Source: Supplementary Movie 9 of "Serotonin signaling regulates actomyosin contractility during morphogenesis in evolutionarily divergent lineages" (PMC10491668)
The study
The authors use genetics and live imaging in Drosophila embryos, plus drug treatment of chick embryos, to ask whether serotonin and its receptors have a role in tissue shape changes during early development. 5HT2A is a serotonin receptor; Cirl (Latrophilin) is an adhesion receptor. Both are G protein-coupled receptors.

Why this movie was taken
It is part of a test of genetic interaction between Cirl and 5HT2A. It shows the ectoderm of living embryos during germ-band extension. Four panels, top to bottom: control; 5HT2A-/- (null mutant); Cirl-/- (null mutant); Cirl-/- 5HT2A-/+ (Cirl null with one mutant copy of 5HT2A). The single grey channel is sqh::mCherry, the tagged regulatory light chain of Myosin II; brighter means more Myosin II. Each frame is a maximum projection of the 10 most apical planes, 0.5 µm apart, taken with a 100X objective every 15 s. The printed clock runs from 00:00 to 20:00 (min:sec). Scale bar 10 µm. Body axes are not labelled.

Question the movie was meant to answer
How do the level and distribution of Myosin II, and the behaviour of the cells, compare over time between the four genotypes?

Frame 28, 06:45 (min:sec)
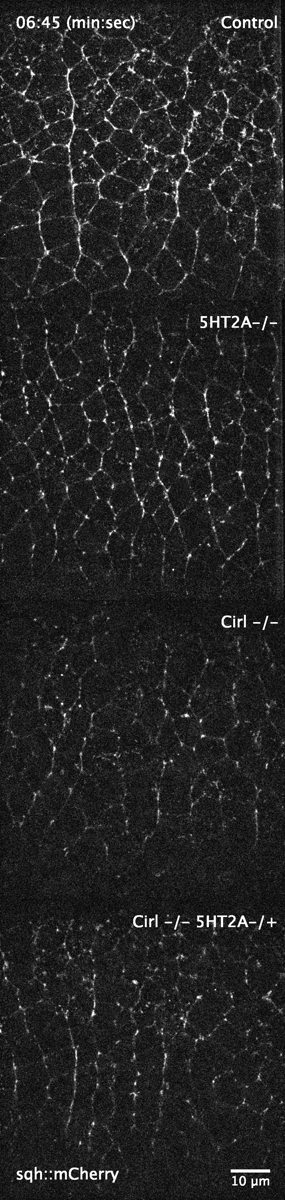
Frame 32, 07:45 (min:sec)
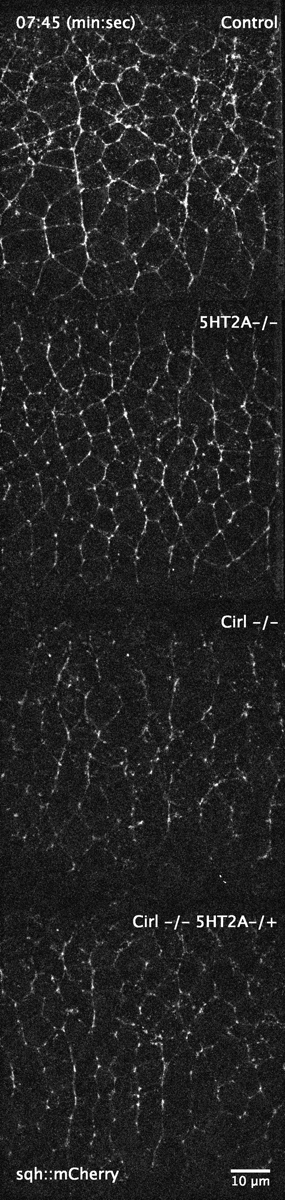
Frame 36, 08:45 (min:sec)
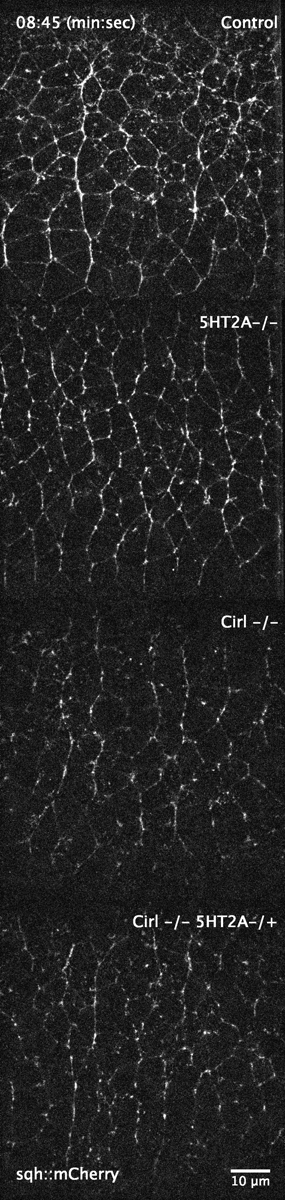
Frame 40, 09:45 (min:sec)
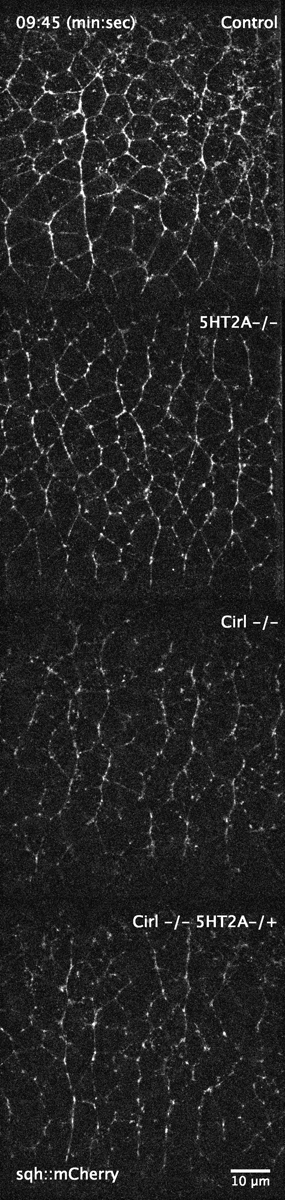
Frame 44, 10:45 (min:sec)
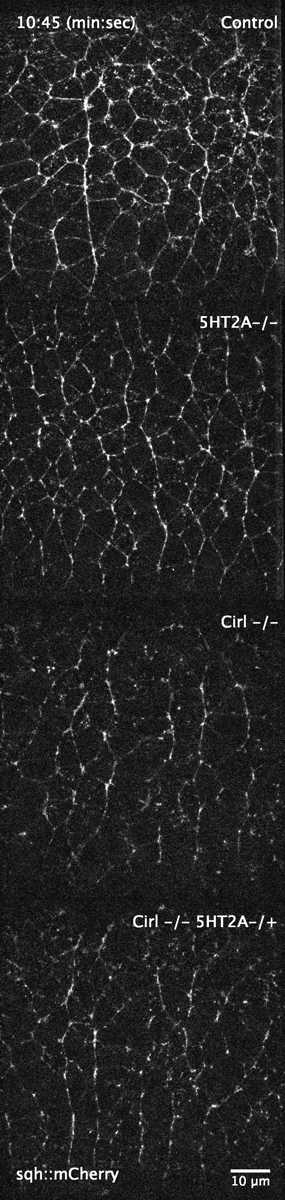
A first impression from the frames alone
The interface with the strongest, most persistent Myosin II does not clearly shorten. Seen: from about 06:45 to 20:00 the lower main cable stays a nearly continuous, straight, Myosin II-rich line. Its vertices do not clearly converge, while a weaker, short junction elsewhere collapsed to a point within about 2 min. Known: polarised junctional Myosin II shrinks such interfaces in this tissue, but supracellular cables at parasegment boundaries also hold cells apart. Inference: this line may be a tension-holding boundary cable rather than an intercalating interface, or its tension may be balanced by neighbouring cells or by dorsoventral pulling. Pooling both kinds of vertical junction would blur the link between Myosin II level and exchange.

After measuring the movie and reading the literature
A lasting Myosin line whose cell contacts change
In one control fly embryo a bright Myosin II line persists and its long lower contact does not shorten, but four of six tracked contacts along the same line shrink, much as already described for parasegment boundaries and similar stripe borders.

What cannot be settled here comes first. The embryo carries no boundary marker and was not ablated, so neither the identity of the line nor its tension is tested. I did not measure straightness or run a matched off-cable column for cell crossing. The main count comes from six contacts in one embryo.

During germ-band extension, vertical contacts rich in Myosin II are expected to shrink and drive neighbour exchange. The first reader noticed that the brightest vertical line in the control panel did not seem to shorten, and suggested a boundary cable rather than an intercalating interface.

The line is real and lasts from about 06:45 to the end. Following the cells beside it, its long lower contact does not shrink: 8.2 µm at frame 28, 11.0 at 64, 9.0 at 80. A three-cell stretch kept its length, though a four-cell stretch shortened from 31.1 to 26.6 µm.

Two parts of the observation fail. This contact is not the one with most Myosin II: it is at the 39th-71st percentile of tall vertical contacts. And the line is not made of fixed contacts: 4 of 6 shrank by more than a fifth between frames 32 and 78. Contact 69-70 vanished as 70-81 took its place in the line; 32-33 vanished as 33-44 grew. None of 12 coloured flanking cells crossed, by eye. This partly meets the reader's own refuting condition.

Whether cable contacts shrink less than other vertical contacts stays open. Over frames 32-78 they shrank slightly more (0.40 v 0.52 of initial length); over frames 44-68 slightly less (0.96 v 0.85). In Movie 2, 4 of 7 control and 4 of 9 5HT2A-/- cable contacts shrank, and over frames 41-99 the control cable kept more length than other contacts (0.79 v 0.62). That cable was chosen at the last frame, which favours survivors.

The best reading is an ordinary parasegment-boundary-like cable or a similar stripe border. Persistence and the roughly 30 µm spacing fit; brightness is circular. Why the lower contact holds is untested; some off-line contacts at that level also changed little while others collapsed.

The source paper infers non-shrinking cables only for 5HT2A overexpression, and reviewer 2 raised boundary versus other vertical junctions without a firm answer. Fig. 3e-g does not follow contacts. Pooled brightness still went with faster shrinkage (r=-0.47), so these data do not show that pooling blurs the link.

Tetley and colleagues already described such boundaries as straight, Myosin II-rich and fast-recoiling, yet sites of exchange, with some contacts that never exchange and others that exchange and stay boundary. I score this as known.

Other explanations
1. The whole cable is static, holds tension and does not intercalate (the reader's strong form). For: the three-cell stretch stays at 23-27 µm; in frames 44-68 only 2 of 6 cable contacts shrank >20% v 13 of 29 others. Against: 4 of 6 shrank over frames 32-78 and partners changed. About 7%.
2. An ordinary chain of intercalating contacts with no compartment identity. For: no consistent difference in shrinkage; no marker; no off-cable column tested. Against: persistence, 0 of 12 crossing. About 15%.
3. Projection or focus artefact (curved surface, panel edge). For: dim lower edge, about 130 px drift. Against: vertices traceable frame to frame, and adjacent contacts change in different directions. About 3%.
Compatible with any of these - position effect: contacts low in the panel stay long on or off the line. For: some low off-line contacts changed little (69-79 from 9.4 to 9.3 µm, 80-86 from 8.0 to 6.3). Against: others there collapsed (74-80 from 3.9 to 0, 68-71 from 4.6 to 1.0), and 77-81 grew. About 35% as a contribution.

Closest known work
Nearest: PMC4915814 (Tetley 2016, opened). Same: Myosin II-rich parasegment boundaries straighten during germ-band extension, recoil about twice as fast as +1 contacts, act as barriers, and are sites of T1s. About a quarter of interfaces (stripes S1, S2) are boundary interfaces that never undergo T1; another quarter do, and some of those remain boundary. Differs: six tracked embryos with ablation and eve-GFP; not these genotypes. Left as new here: nothing established; only the conserved length of one three-cell stretch in one embryo was not met in what I read.
PMC9687003 (2022, opened): boundaries stay aligned while control columns lose alignment; needs Tartan. No contact fate in passages read.
PMC6037471 (Vanderleest 2018, opened): vertices slide so one contact shortens as its neighbour lengthens, total length conserved; not boundary-specific in passages read.
PMC11756375 (2025, opened): contractile vertical contacts are replenished by rotation of others.

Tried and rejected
Unseeded watershed on every frame over-segmented; seeded propagation replaced it. The apparent 32-42 to 42-44 swap before frame 30 was discarded because the 32/44 border is jagged there. Small contacts flicker near 0.5-1.5 µm (42-44: 0.5, 1.5, 0.8, 0 at frames 68-80), so exact loss times are uncertain. Contacts 77-87 and 93-97 were not counted: they run to the lower edge or their labels fail there. Testing whether cable contacts shrink less gave mixed signs. In Movie 2 the control cable enters from the left edge, so summed length and early sides are unreliable; my earlier wording that only one contact held there was wrong and is corrected. Movie 3 tracking did not complete. Column spacing rests on intensity peaks only. Not run: straightness, matched off-cable column for crossing, significance tests.

